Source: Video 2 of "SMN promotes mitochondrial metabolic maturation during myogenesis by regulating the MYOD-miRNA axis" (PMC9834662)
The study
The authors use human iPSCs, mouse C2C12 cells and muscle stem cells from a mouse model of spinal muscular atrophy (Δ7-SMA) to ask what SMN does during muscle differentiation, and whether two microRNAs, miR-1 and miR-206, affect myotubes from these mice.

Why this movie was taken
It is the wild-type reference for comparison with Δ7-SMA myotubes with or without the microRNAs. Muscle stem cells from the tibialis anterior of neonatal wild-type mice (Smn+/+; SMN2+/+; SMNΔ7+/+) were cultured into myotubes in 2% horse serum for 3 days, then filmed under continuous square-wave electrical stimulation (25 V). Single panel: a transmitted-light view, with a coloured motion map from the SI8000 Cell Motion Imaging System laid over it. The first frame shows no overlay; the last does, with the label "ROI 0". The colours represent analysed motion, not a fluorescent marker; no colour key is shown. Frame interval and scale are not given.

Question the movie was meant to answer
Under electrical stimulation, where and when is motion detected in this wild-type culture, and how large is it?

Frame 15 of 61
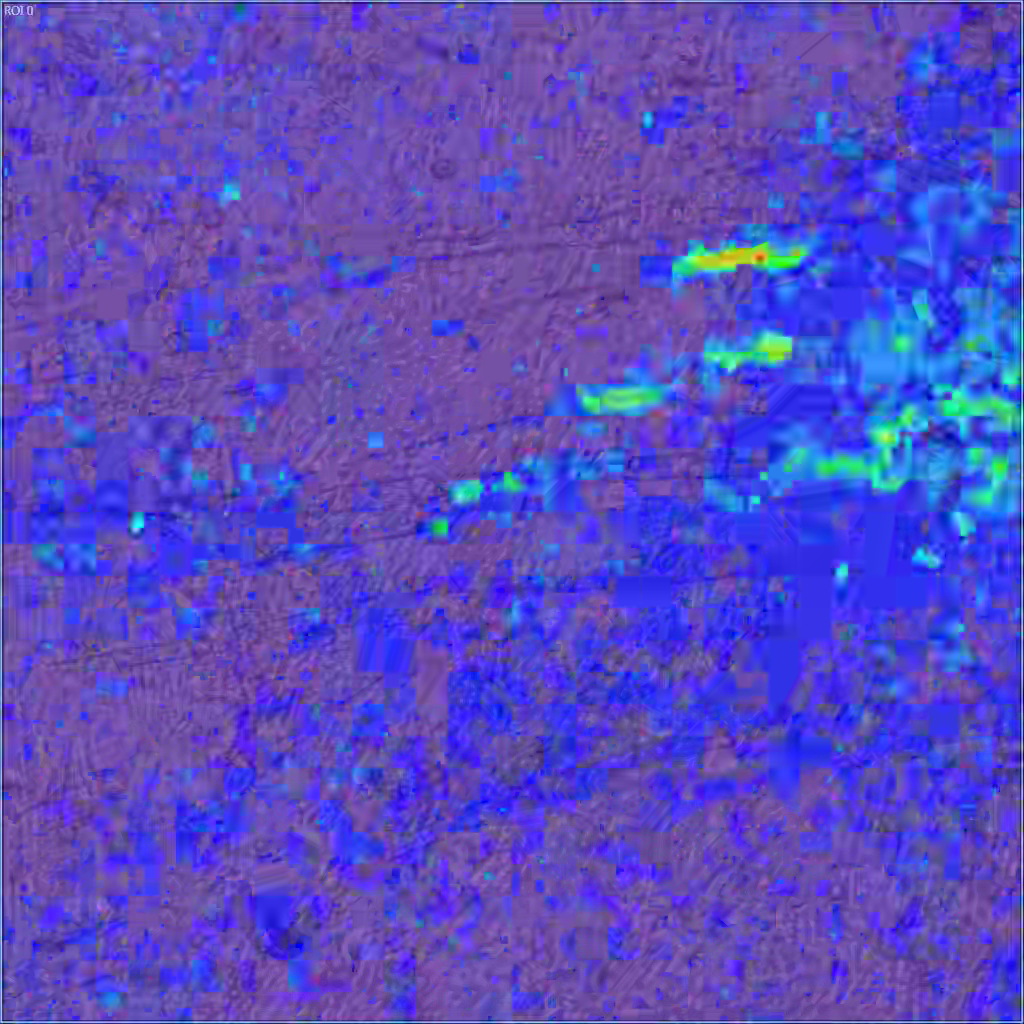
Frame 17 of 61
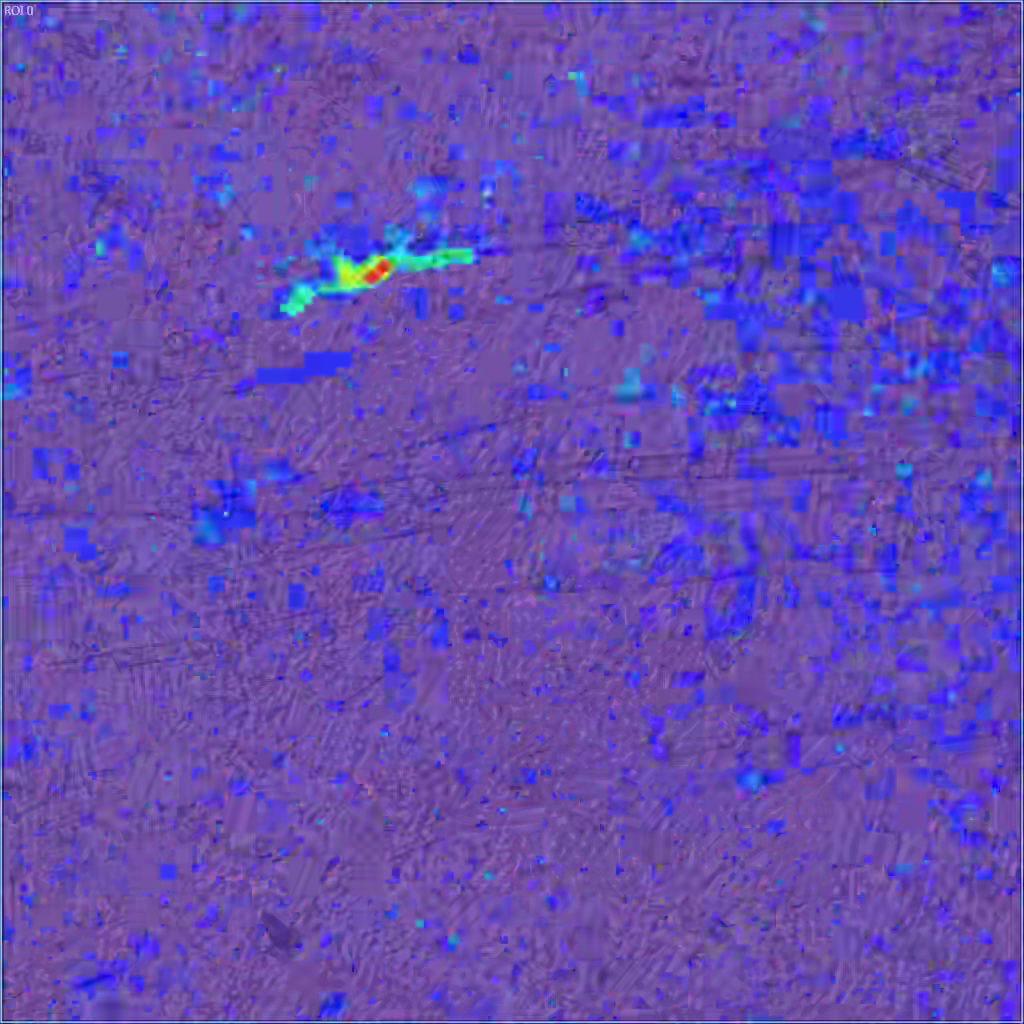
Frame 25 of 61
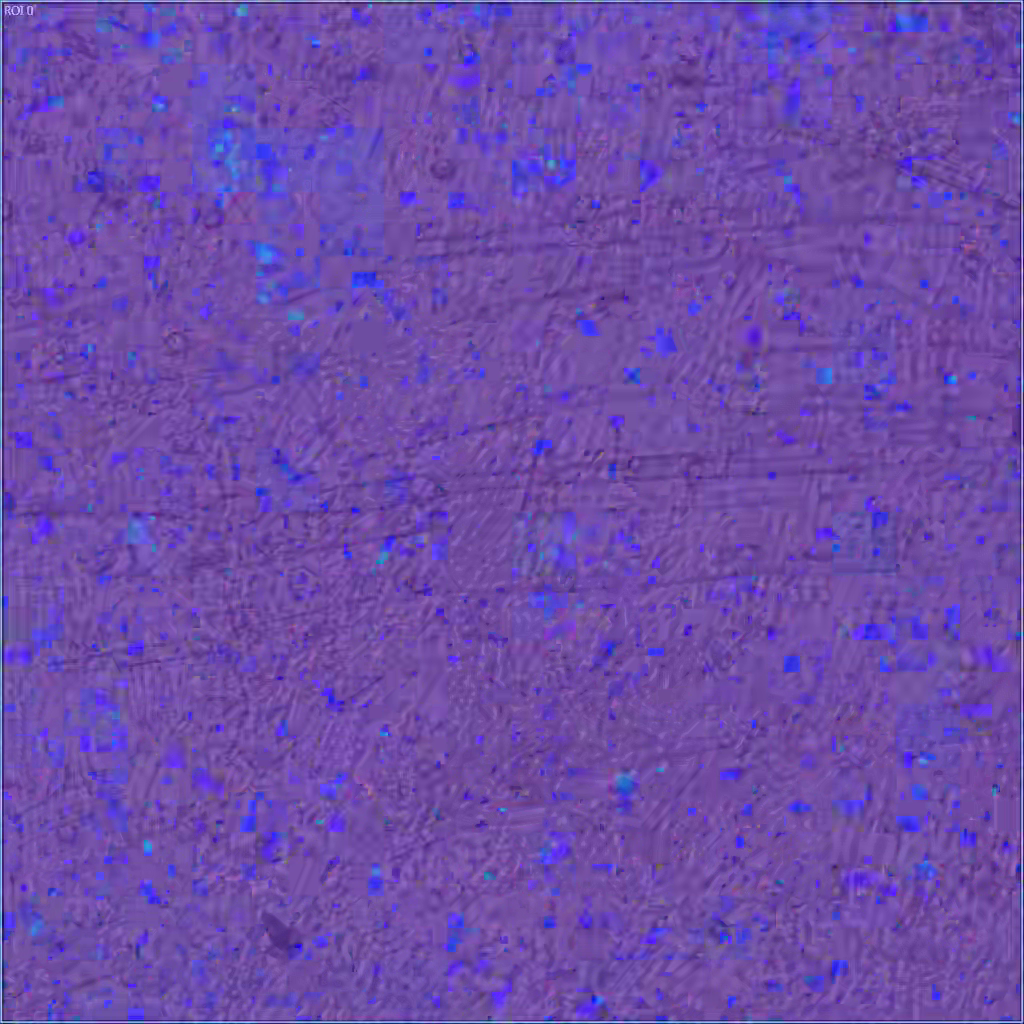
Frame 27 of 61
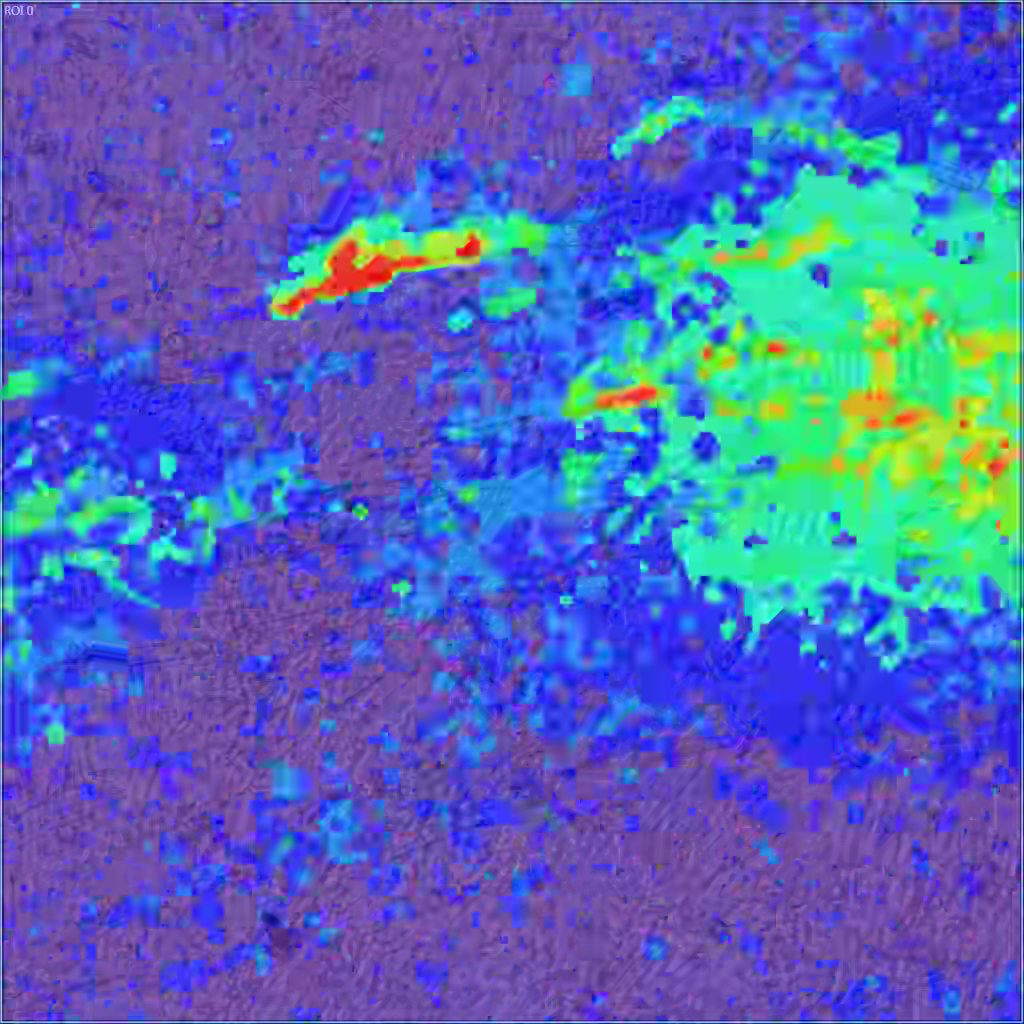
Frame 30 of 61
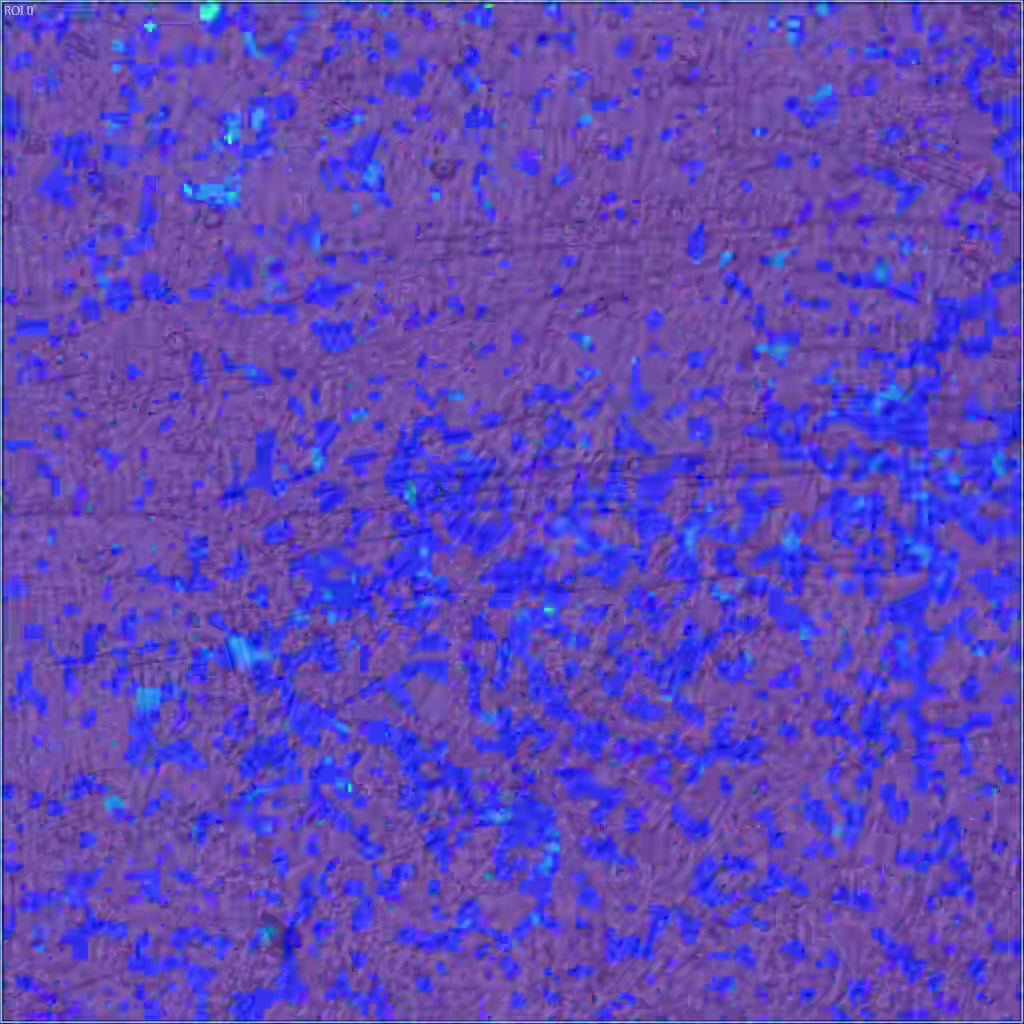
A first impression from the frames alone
The same outlying myotube contracts promptly but always lets go last, after its neighbouring stretch. Seen: the outlying band moves with everything else at frames 10, 27, 43 and 60, but in release it becomes strong only one frame after the adjoining stretch (15 then 16; 31 then 32; 48 then 49) and keeps moving after the bundle has faded (frames 17-18, 33-34, 50). Inference: the lag is a stable local property of relaxation and not of excitation. A slack or bowed stretch freed when its neighbour yields, slower SERCA clearance, or sarcomeres that hold force longer could each cause it.

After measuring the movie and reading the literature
One bowed muscle-cell stretch springs back late
In one sheet of shocked mouse muscle cells, all regions tighten within the same movie frame, but on all three complete beats one bowed stretch springs back sideways about two frames after a neighbouring bowed stretch.

First, what could not be shown. No independent field repeats this: Video 8 has unstable release order, its raw Video 7 moves too little to time, and Videos 4 and 6 lack a regular cycle. No calcium, tension or staining data exist for these cells, so the cause is untested.

The timing itself is real in this field. Both stretches start in the same frame in 4 of 4 contractions. The outlying band then releases 1.93, 1.75 and 1.74 frames after the adjoining streak, 3 of 3 complete cycles. Of the ten latest blocks in the field, 9, 9 and 7 lie in or touch it; only 0 of 110, 1 of 120 and 3 of 109 blocks elsewhere are later than its median.

The uncoloured Video 1 shows the same field and the direction of movement. The band is a bowed stretch drawn about 2.6 px sideways, held, then sprung back; the bundle moves lengthwise. Its sideways half-release follows the adjoining bend's by 2.0-2.9 frames.

Several results narrow the claim. The adjoining bend recoils sideways 0.9-1.8 frames before its own lengthwise return, so against that return the lag is only 0.7-1.1 frames. Elsewhere near the edge, lengthwise return in Video 1 is about as late as the band, although those movements are small and the video contains frozen frames. Six hand-picked patches suggested a right-to-left sweep (r=-0.88), but over all moving blocks, without the band, correlation falls to -0.23 to -0.46 and nearly vanishes within the right half. The left side is only about 0.4-0.7 frame later. I have withdrawn the sweep. The delay is mainly local, as the reader said.

My preferred cause, inferred and held at about 0.45, is bow geometry with mechanical coupling: a straightened tube returns sideways only when tension is low or a neighbour yields. This includes the reader's first suggestion. Against it, the adjoining bow recoils early rather than late, and delay does not follow bow size (r=0.25). Locally slower relaxation (0.3) is a serious rival. Synchrony within one frame supports, but does not prove, that excitation is not delayed.

The paper gives maximal velocity and averaged traces, not release order or direction. The nearest opened paper, PMC7511828, reports spatially ordered relaxation in cardiomyocyte sheets on this instrument. What remains new is small: a late sideways recoil of one bowed stretch, one field, three beats.

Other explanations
1. Locally slower relaxation (calcium clearance, slow myosin, sarcomeres holding force). FOR: almost no block outside the band is as late (0/110, 1/120, 3/109); highly repeatable; the six-patch line under-predicts the band by 0.7-1.1 frames. AGAINST: no direct evidence; part of the gap is an early sideways recoil of the neighbour. Likelihood 0.3.

2. Field-wide gradient of relaxation or stimulus. FOR: left blocks are about 0.4-0.7 frame later than right blocks in 3/3 cycles. AGAINST: too small for a 1.7-1.9-frame lag, and no gradient within the right half. Likelihood 0.12.

3. Display or threshold effect: a large excursion stays coloured longer. FOR: largest bow; may lengthen the coloured tail. AGAINST: raw sideways half-release is also later in 3/3. Likelihood 0.08 as the main cause.

4. Video coding or frame numbering. FOR: V1 is blurred in time, and its lengthwise times near this edge do not separate from the band. AGAINST: the motion map, a separate file, shows the two stretches bright in different frames, 3/3. Likelihood 0.05.

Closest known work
Nearest: PMC7511828 (opened by passages). hiPSC-cardiomyocyte sheets on the SI8000: relaxation motion spreads from centre to periphery, depends on pacing site, and need not follow excitation order; the authors suggest local calcium uptake and passive stretch. Same: spatially ordered relaxation in a contracting sheet. Differs: electrically coupled heart cells. Left as new here: one bowed stretch in a skeletal myotube culture with synchronous onset (within a frame) and late sideways recoil.

PMC8534131 (opened by passages): iPSC myotubes under pulses; displacement and share contracting; no release order in the passages read.

Not opened, abstracts only: PMC12143780, mechanical extending wave along a twitching frog fibre; PMC7932984, slow then fast relaxation of single myofibrils; PMC6597731, lengthening waves with lateral mechanics in a myofibril.

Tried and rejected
A continuous right-to-left release sweep across the sheet, claimed in my first draft: withdrawn, since it is nearly absent within the right half once the band is left out. Strictly fixed order of six patches: raw order identical in 2 of 3 cycles with one swap (patches at x=515 and 240) in the other; colour order differs between cycles in the closely timed patches. Bow size as sole cause: not supported. Band last on every raw measure: not supported. Repeat in V8 failed; V7 too small to time (a first attempt found 0 of 225 usable patches and stopped with an error). Dense flow gave no output; the first tracker failed its shift test and was corrected. Frame time from Fig 7L could not be fixed.

